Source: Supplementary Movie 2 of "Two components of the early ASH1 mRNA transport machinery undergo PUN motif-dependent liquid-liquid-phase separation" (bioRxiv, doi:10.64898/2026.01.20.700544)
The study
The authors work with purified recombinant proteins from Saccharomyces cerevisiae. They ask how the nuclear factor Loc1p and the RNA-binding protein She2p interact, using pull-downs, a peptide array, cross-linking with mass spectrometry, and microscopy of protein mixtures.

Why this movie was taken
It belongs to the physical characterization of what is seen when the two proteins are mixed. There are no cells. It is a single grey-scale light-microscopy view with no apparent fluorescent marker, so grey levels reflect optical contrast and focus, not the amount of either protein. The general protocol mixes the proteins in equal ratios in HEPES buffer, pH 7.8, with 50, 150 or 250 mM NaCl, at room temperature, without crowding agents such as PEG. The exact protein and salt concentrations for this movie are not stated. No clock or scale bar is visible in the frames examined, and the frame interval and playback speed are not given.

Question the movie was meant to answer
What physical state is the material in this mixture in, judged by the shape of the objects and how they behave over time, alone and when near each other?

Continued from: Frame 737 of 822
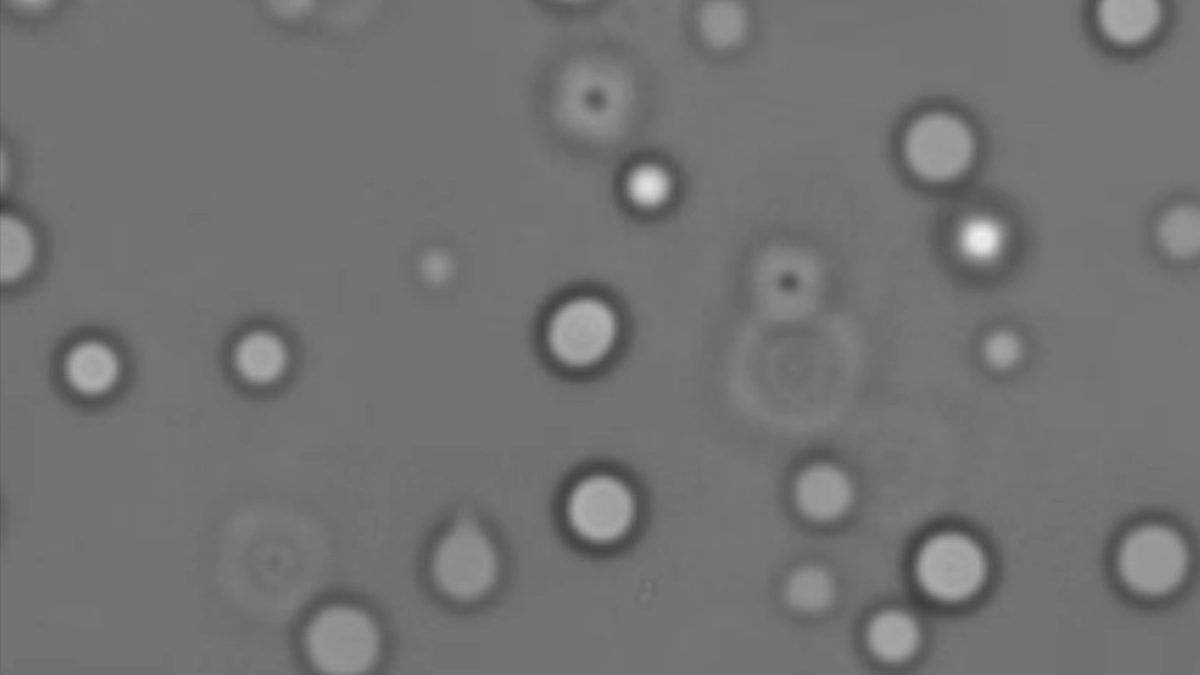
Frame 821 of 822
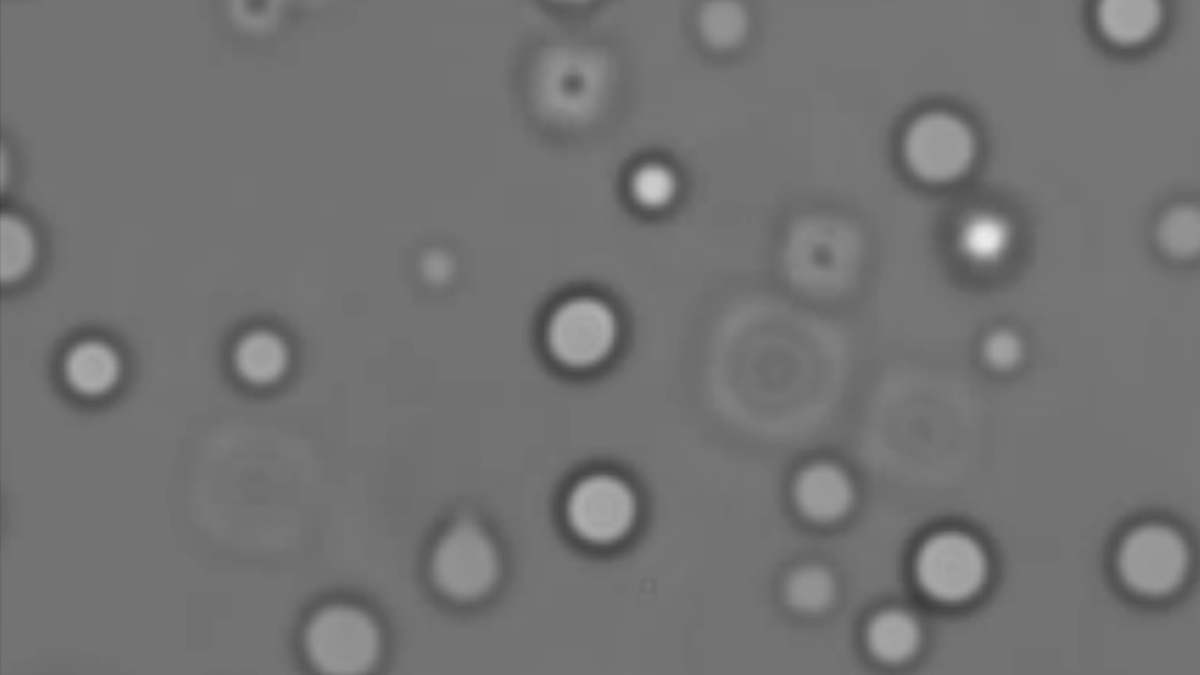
The suspended condensates ended the movie still free to separate after overlapping. The dark-centred body first slid further over the wide ring, then moved up and right until it lay clear, both outlines intact, so they passed at different depths. The diffuse bright condensate came close to the settled disc above it and backed off without deforming it. The small bright one rose toward its ringed neighbour, then returned as that neighbour moved away. The ring at lower left faded as it rose, probably by moving deeper out of focus.

The central body is now almost circular, only about 10% longer than wide. Over the whole movie two outlined discs gained a widening neck, became a notched egg, then an oval and finally this single smooth body, with no lasting pause. That is slow coalescence of a viscous liquid. The compact right-hand spot has become a round, flat disc, dimmer than when the two bodies joined but wider than the original neighbour, as expected if both droplets are now in it. Many settled condensates are likewise wider and dimmer than at the start, probably because they are spreading on the glass. The teardrop never relaxed, so local pinning or partial hardening remains possible there.

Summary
Loc1p and She2p formed micron-scale, protein-dense condensates without a crowding agent, probably through many weak contacts between She2p assemblies and basic, flexible Loc1p. In other work Loc1p alone stayed dispersed at 30 µM and needed RNA to form droplets (PMC11662656), so She2p may take that role here, although carried-over RNA is not excluded. From frame 1 the condensates were mostly round, as surface tension would make them. Most sharply outlined ones stayed put, probably on the glass, while a few others diffused in three dimensions and drifted in weak flow. These passed or overlapped neighbours and separated again, mostly at different depths.

The central pair gave the main test. The smaller body jittered freely until about frame 67, then stopped wandering as it touched its neighbour. A thin neck was visible by frame 105, reached 60% of the smaller body's width by frame 201 and nearly all of it by frame 307. The joined body then shortened steadily, from 2.3 times as long as wide at frame 109 to 1.8 at frame 335, 1.4 at frame 499, 1.2 at frame 621 and 1.1 at the end.

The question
The material behaves as a slowly relaxing, viscous liquid. From frame 330 on, the central body's elongation follows a single smooth decay with a time constant of about 225 frames and no sign of arrest, which a rigid aggregate or set gel would not do. The right-hand pair supports this: a free small body joined its flat neighbour at about frame 299, stayed there as a bright spot, then flattened into a round disc about 12% wider than the neighbour had been. The paper's Supplementary Movie 1 shows the same two behaviours, a touching pair rounding into one body and a small droplet that lands and then dims and widens.

The limits are that only one fusion is resolved from neck to near-circle, depth is uncertain, and without a time or length scale the decay cannot be turned into a viscosity. The persistent teardrop leaves local pinning or partial hardening possible. Most overlaps were at different depths, so failure to merge there is not evidence against liquidity.

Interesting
1. The fused central body ended close to where the larger condensate had been, only about a tenth of the way toward the smaller one, where equal freedom to move would have put it about a third of the way. The larger one was probably anchored to the glass and drew in the smaller. I am fairly confident; side-view confocal imaging on passivated and untreated glass would test it.

2. The teardrop had its tip from frame 1 and never relaxed, while the central pair did. A pinned edge, a small attached droplet or locally aged protein could hold it. I cannot choose between them; FRAP of tip and body, with surface passivation and fresh versus aged mixtures, could.

3. Several bright, settled condensates widened by about 15–24% and dimmed through the movie, while two dim, apparently already flat discs hardly changed. A drift in focus should have affected all of them, so slow wetting of the glass is the likelier cause, and it would itself be liquid behaviour. It also explains why the fused central body is about 10% wider than a sphere of the combined volume. Slow growth is not excluded; z-stacks with each protein labelled would measure volume and contact angle and show whether both proteins share every condensate.

